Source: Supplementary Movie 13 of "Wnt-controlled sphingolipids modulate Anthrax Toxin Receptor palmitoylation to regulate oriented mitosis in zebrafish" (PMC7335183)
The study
The authors examine how division orientation is set in dorsal epiblast cells of zebrafish embryos during gastrulation, and ask whether Wnt signalling and membrane lipids (sphingolipids) play a part. They use morpholino knockdowns, with or without added sphinganine, a sphingolipid precursor.

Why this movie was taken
It belongs to the spindle-tracking experiments, in which the two centrosome positions are followed over time in a dividing cell. The cell is in a living embryo and expresses GFP-doublecortin (green), used to image the mitotic spindle; the mRNA was injected into one cell of eight, so only some cells are labelled. The embryo is a wnt5b morphant. It was probably also injected with sphinganine, but the available text is cut off and does not settle this; the untreated wnt5b morphant is the other possibility. Single panel, confocal time-lapse; in these experiments the animal pole is up, so the animal-vegetal axis runs vertically. Frame interval and scale are not given.

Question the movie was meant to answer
How does the spindle's angle relative to the animal-vegetal axis behave over time, and what is the orientation at division?

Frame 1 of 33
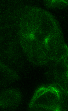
A dorsal epiblast cell is entering mitosis, and its two centrosomes are about to build the spindle whose axis will set the plane of cleavage. Doublecortin binds microtubules, so GFP-doublecortin reports where they are concentrated: at the poles and, later, along the spindle. In many animal cells, cortical dynein pulls on astral microtubules to turn the spindle, and cues at the membrane decide where that pull is strongest. In zebrafish gastrulae, dorsal epiblast divisions normally tend to align with the animal-vegetal axis, and Wnt/planar polarity signalling contributes (PMC5319674). Here Wnt5b is depleted, probably with sphinganine added back, so the test is whether the spindle still finds and holds that axis.

The cell has already withdrawn its microtubules into two compact foci, but it has not finished rounding: faint cytoplasmic signal and a brighter rim along one flank outline an oval, roughly 1.4 times longer than wide, elongated more along the animal-vegetal axis than across it. Cell shape is therefore a possible cue beside any membrane signal. Its vegetal neighbour keeps a dense microtubule cage arching over a dark region, probably its nucleus, as expected in interphase. No filled spindle joins the two foci yet, which suggests prophase or early prometaphase. One focus has short arms, probably microtubules skirting the nucleus or chromosomes. The line between the centrosomes lies nearly across the animal-vegetal axis, roughly 75° from it in this plane, so alignment would require a large rotation.

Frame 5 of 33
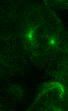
The two centrosomes are moving apart and maturing into microtubule asters, but the axis between them is hardly turning. Their separation grew by nearly half, mostly over the first two or three frames and then levelling off, while the axis stayed roughly 65-75° from animal-vegetal with only small wobbles. In other cells, kinesin-5 slides antiparallel microtubules to push centrosomes apart, and dynein at the nuclear envelope or cortex pulls them; either could be acting here.

GFP-doublecortin has become brighter at both poles, which probably reflects more microtubule nucleation as mitosis advances, although a change in focal depth could add to it. Microtubules from one pole now curve around the dark space between the centrosomes, as if skirting a nucleus or chromosome mass. With no spindle yet bridging that space, prophase or early prometaphase still fits. The vegetal neighbour keeps its microtubule cage and stays in interphase. No sustained rotation toward the animal-vegetal axis has begun.

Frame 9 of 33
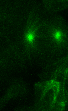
The centrosome pair is now turning, but the rotation has not brought it closer to the animal-vegetal axis. The axis swung steadily in one direction by about 20°, from roughly 74° through perpendicular at frame 8 to just beyond it. About half of that turn came in the first frame. One pole moved animalward while its partner stayed nearly in place or sank slightly. Unequal dynein pulling on the two asters could produce this, though rotation or tilting of the whole cell could also contribute.

The cell is also rounding up: by frame 6 its faint outline looks rounder than the oval at the start, so this first turn overlaps with mitotic rounding and with the change in cell shape. The poles resumed separating, by about 20%, then plateaued after frame 7, perhaps as outward and inward forces came into balance. Both asters are broader and brighter, consistent with continued centrosome maturation. Faint microtubules arch around the dark centre without a dense spindle filling it, so prophase or prometaphase still fits. The vegetal neighbour's microtubule cage has narrowed into a tent, but it remains interphase-like; movement or a changed focal plane may explain its shape.

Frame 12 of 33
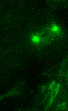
The cell has probably broken down its nuclear envelope and begun building a bipolar spindle, while the axis keeps rotating the same way and now approaches the animal-vegetal axis. Through frame 11 the centrosomes stayed far apart around a dark centre, with microtubule arms probably skirting the nucleus. By frame 12 those arms have shrunk, and GFP-doublecortin marks faint microtubules bridging the poles, which suggests that the earlier frames were prophase and this is prometaphase.

In that same single step the poles drew together by about a quarter. Inward forces from motors crosslinking the new spindle microtubules probably now outweigh outward pull; tilting could also shorten the projected distance, though both poles stay bright and sharp.

The axis turned steadily, roughly 8-10° per frame, from about 86° to 62° from animal-vegetal. Because this began before the spindle was visible, it probably acts on the asters, through cortical dynein or rotation of the whole cell. The vegetal neighbour still looks interphase-like.

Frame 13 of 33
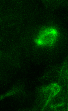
The cell has now assembled a true spindle, which supports the earlier reading that its nuclear envelope had broken down by frame 12. In one frame, GFP-doublecortin went from a faint bridge to a broad, barrel-like array between the poles, while the polar foci became smaller and less dominant. Microtubules are therefore accumulating in the former nuclear space, probably through nucleation near chromosomes as well as growth from the centrosomes. The dimmer patches inside may be chromosomes, which are unlabelled. With microtubules still uneven and bowed along the flanks, this looks like prometaphase rather than a settled metaphase.

The poles drew together by roughly another fifth, as expected if microtubule crosslinking and inward motor forces are compacting the spindle, although some tilt could contribute.

The axis turned a further 8° or so, to about 54° from animal-vegetal. Rotation thus continues at its earlier pace through spindle assembly, but alignment remains far off. The vegetal neighbour still has an interphase-like array.

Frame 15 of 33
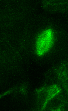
The cell has packed its spindle into a dense, pointed array and is swinging it toward the animal-vegetal axis about twice as fast as before. The pole-to-pole axis went from roughly 55° to 41° and then 24° from animal-vegetal, about 15° per frame. The vegetal pole travelled almost straight vegetalward in both steps, while the animal pole held its level and shifted sideways mainly in the second. The turn is therefore uneven, as expected if the vegetal aster were being pulled harder, probably by cortical dynein. Whole-cell rotation remains possible, because the cell, only faintly outlined by its cytoplasmic signal, shows no surface landmark that would reveal it.

The spindle also regained a little length, by about 15% from end to end, and narrowed, partly reversing the earlier compaction. Outward sliding or polar pulling could extend it, but loss of tilt would look similar. GFP-doublecortin now fills the interior, closing the dark slit seen at frame 14, so late prometaphase or early metaphase fits. No midzone gap suggests anaphase. Despite Wnt5b depletion, this spindle can turn toward the axis; whether it holds there is untested.

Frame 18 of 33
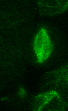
The spindle has now come almost into line with the animal-vegetal axis, so this Wnt5b-depleted cell can reach that axis before anaphase. Rotation paused at about 24° through frame 16, then resumed in two growing steps, to about 17° and then 5°. It has not yet shown that it will stop there.

In the last step the animal pole swung sideways while the vegetal pole barely shifted, so a stronger vegetal pull no longer explains the turn by itself. Torque may pass between asters through cortical dynein, though whole-cell rotation could do the same. Neighbouring cells also slid vegetalward, so some of the vegetal pole's descent is shared tissue movement or drift.

The spindle lengthened by about a fifth over the pause and the step after it, then plateaued. Its middle has broadened and dimmed between microtubule-rich flanks, perhaps because unlabelled chromosomes occupy it or the focal plane changed. Pointed poles and a continuous spindle fit metaphase or late prometaphase; no anaphase midzone has appeared.

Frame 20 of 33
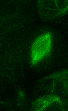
The spindle did not hold its alignment. It has swung away from the animal-vegetal axis, so near-alignment at frame 18 was a passing position. The axis drifted only from about 5° to 8° at frame 19, then jumped to about 27°, one of the largest single-step turns so far.

In the first step the spindle mostly slid vegetalward along with its neighbours, which is shared movement. In the second, the two poles moved sideways by similar amounts in opposite directions while the neighbours barely moved or turned. The spindle therefore pivoted about its middle, as expected if both asters were being pulled, probably by cortical dynein, although the whole cell could be turning.

Spindle length is nearly unchanged, with pointed poles and no midzone gap, so metaphase still fits. In Xenopus embryonic epithelium, metaphase spindles also rotate and oscillate before anaphase. Weak anchoring without Wnt5b is possible, but one cell cannot show that.

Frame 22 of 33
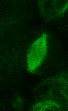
The spindle has stopped turning away and is swinging partway back toward the animal-vegetal axis while it lengthens. The axis held at about 27-28° through frame 21, then returned to roughly 21° in one step. Approach, retreat and partial return suggest that cortical pulls on the two asters are still shifting in balance; one reversal is too little to call a regular oscillation, and whole-cell rotation remains possible.

The spindle is about a sixth longer, mostly in the last step. Its vegetal pole descended while its animal pole hardly moved, but neighbouring microtubule arrays also slid vegetalward, so perhaps half of that descent is shared tissue movement. Relative to the neighbours, both poles probably moved outward, as cortical pulling or microtubule sliding would produce; reduced tilt could also contribute.

GFP-doublecortin now fills the spindle more evenly, without the half-spindle split or midzone that would mark anaphase. Late metaphase fits best, though the abrupt lengthening means very early anaphase cannot be excluded, because chromosomes are unlabelled.

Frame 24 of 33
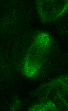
The cell has entered anaphase, with the spindle lying roughly 21-25° from the animal-vegetal axis and wobbling by only a few degrees. Frame 22 was therefore at or just before anaphase onset. At frame 23 the spindle interior thinned while microtubules persisted along its flanks; by frame 24 GFP-doublecortin marks two polar caps joined by a faint midzone. This fits half-spindles shortening as chromosomes are drawn poleward, although the chromosomes are unlabelled.

The spindle also lengthened by about 15% over two similar steps. Its vegetal end descended farther than the neighbouring arrays, while its animal end stayed level or rose slightly, so the poles truly separated. This resembles anaphase B, driven by midzone sliding, cortical dynein pulling, or both. The blunter poles probably reflect microtubules splaying and being remodelled at the asters.

The earlier swings have damped as the spindle elongates, leaving it oblique but much closer to animal-vegetal than at the start. No furrow is visible yet.

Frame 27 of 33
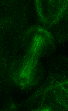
The cell has moved from anaphase into late anaphase or early telophase and is building the central spindle that helps place its cleavage furrow. GFP-doublecortin was sparse between the polar caps at frame 25, formed a faint bridge at frame 26 and became a narrow, continuous bundle at frame 27. In other cells, PRC1 and kinesin-4 crosslink such midzone microtubules, and centralspindlin there promotes furrowing.

Meanwhile the polar caps loosened, and microtubules now spread in an arc beneath the animal end and in a broader fan at the vegetal end. Astral arrays are probably expanding as mitotic kinase activity falls. The labelled array is about a third longer overall, although some of this is aster spreading rather than pole separation. One flank of the cell, faintly outlined by its cytoplasmic signal, bulged outward at frame 25, flattened at frame 26 and is indented almost to the bundle at frame 27, so a furrow is cutting in from that side; the opposite flank is too faint to judge.

The division axis stayed about 20-24° from animal-vegetal, without renewed swinging, so cleavage is starting oblique but nearer animal-vegetal than the starting axis.

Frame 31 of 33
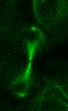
The cell is in telophase and cytokinesis, with the furrow squeezing the central spindle into an early midbody while two daughter nuclei probably re-form. GFP-doublecortin's broad bundle was pinched at its waist at frame 28, then narrowed and brightened into a thin stalk. This strengthens the earlier furrow reading, though the membrane is unlabelled. The faint gap at its waist by frame 31 may be the midbody core, where dense protein can exclude markers in other cells.

From frame 29, microtubules skirt a dark space between each pole and the stalk, probably a re-forming nucleus, and the centrosomes sharpen into compact foci at its far side. The poles separated by only about another tenth over these frames, slowing at the end, as the vegetal one outpaced its neighbours.

The pole axis also turned from about 20° to 10° from animal-vegetal, and the stalk turned with it, from about 22° to 10°, so the orientation seen in anaphase was not final. Furrowing, daughter-cell movement or cortical pulling could cause this; some sideways shift is shared with the animal neighbour.

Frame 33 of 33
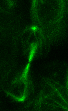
The two daughters are finishing cytokinesis and beginning to rebuild interphase microtubule arrays, while the axis between their centrosomes has stopped turning. The central-spindle remnant has lost most of its flared ends and tightened into two slim bundles meeting at a sharper dark gap, which strengthens the midbody reading. The bundles remain closely apposed, so abscission is not seen. At the vegetal pole, the broad cap resolved by frame 33 into two distinct arms embracing the dark, probably nuclear, space. The animal centrosome sends finer microtubules around its own.

The centrosomes separated by about 7% in the first step, then plateaued. Their axis stayed 10-11° from animal-vegetal, but the stalk swung back the other way, from about 10° to 15° and then 18°. The bridge is therefore no longer locked to the centrosome axis, probably because the daughters or their centrosomes are shifting as they settle.

Overall, this Wnt5b-depleted cell rotated far, came close to the animal-vegetal axis, backed off without crossing it, lay at about 21-25° in anaphase, and ended closer to animal-vegetal. One cell, with uncertain sphinganine treatment, cannot establish rescue.

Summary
A dividing cell orients its spindle through motors, probably cortical dynein, pulling on astral microtubules. This dorsal epiblast cell, still oval at the start, began with two centrosomes about 75° from the animal-vegetal axis (frame 1), which separated and matured into asters as the cell rounded up. From frames 5 to 12 the pair rotated through perpendicular to about 62°. A spindle formed at frames 12-13, suggesting nuclear envelope breakdown, first shortening and then lengthening as it swung to 24° (frame 15) and 5° (frame 18), roughly 100° in all in one direction. It then backed away to about 28° (frame 20), without having crossed the axis, and recovered to about 21° (frame 22). Anaphase was evident by frames 23-24. A furrow indented one flank and the central spindle bundled at frame 27, was pinched at its waist from frame 28, and became a midbody-like bridge between daughters rebuilding their microtubules by frame 33. Frame interval is unknown.

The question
The movie answers clearly for this cell, in projection. The axis starts nearly transverse, rotates far and comes almost into line (frames 1-18), but does not hold; it retreats and partly returns (frames 18-22). At anaphase it lies about 21-25° from animal-vegetal (frames 23-27), so division is oblique but close to that axis. The centrosome axis later turns to about 10° (frames 31-33), so the value depends on when it is read.

The movie only partly addresses mechanism. The study's supplement describes wild-type spindles turning in directed episodes until aligned, and wnt5b-morphant spindles fluctuating at random. The long one-way turn here looks more like the first, which would fit sphinganine rescue, but the later retreat does not, and treatment is uncertain. Tilt in depth is unmeasured and can be large: in companion Movie 12 the spindle is at one stage seen almost end-on.

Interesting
1. Rotation started before a spindle was visible (frames 5-12), so torque may act on the asters during prophase, or the whole cell may turn. I am fairly sure of the timing, unsure of the cause. Cell shape is a rival cue: in Xenopus embryonic epithelium, spindles rotate toward the cell's long axis (PMC5839792), and this cell began oval, elongated more along animal-vegetal than across it. Label membrane and chromatin, then inhibit dynein or depolymerise astral microtubules.

2. The spindle reached near-alignment, lost it, and then wobbled only a few degrees through anaphase (frames 18-24). Anchoring may be weak, or metaphase wobble may be normal. The retreat is clear; linking it to Wnt5b is a guess. Compare three-dimensional angle traces in many control, morphant and sphinganine-treated cells.

3. The axis moved from about 20° to 10° during cytokinesis (frames 28-31); then the midbody stalk, which had turned with it, swung back to about 18° while the centrosome axis stayed put (frames 31-33). Daughter movement could correct an oblique division. Both turns are clear, though tissue drift contributes. Track daughter nuclei and membranes against neighbours, and test by locally blocking furrowing or myosin.

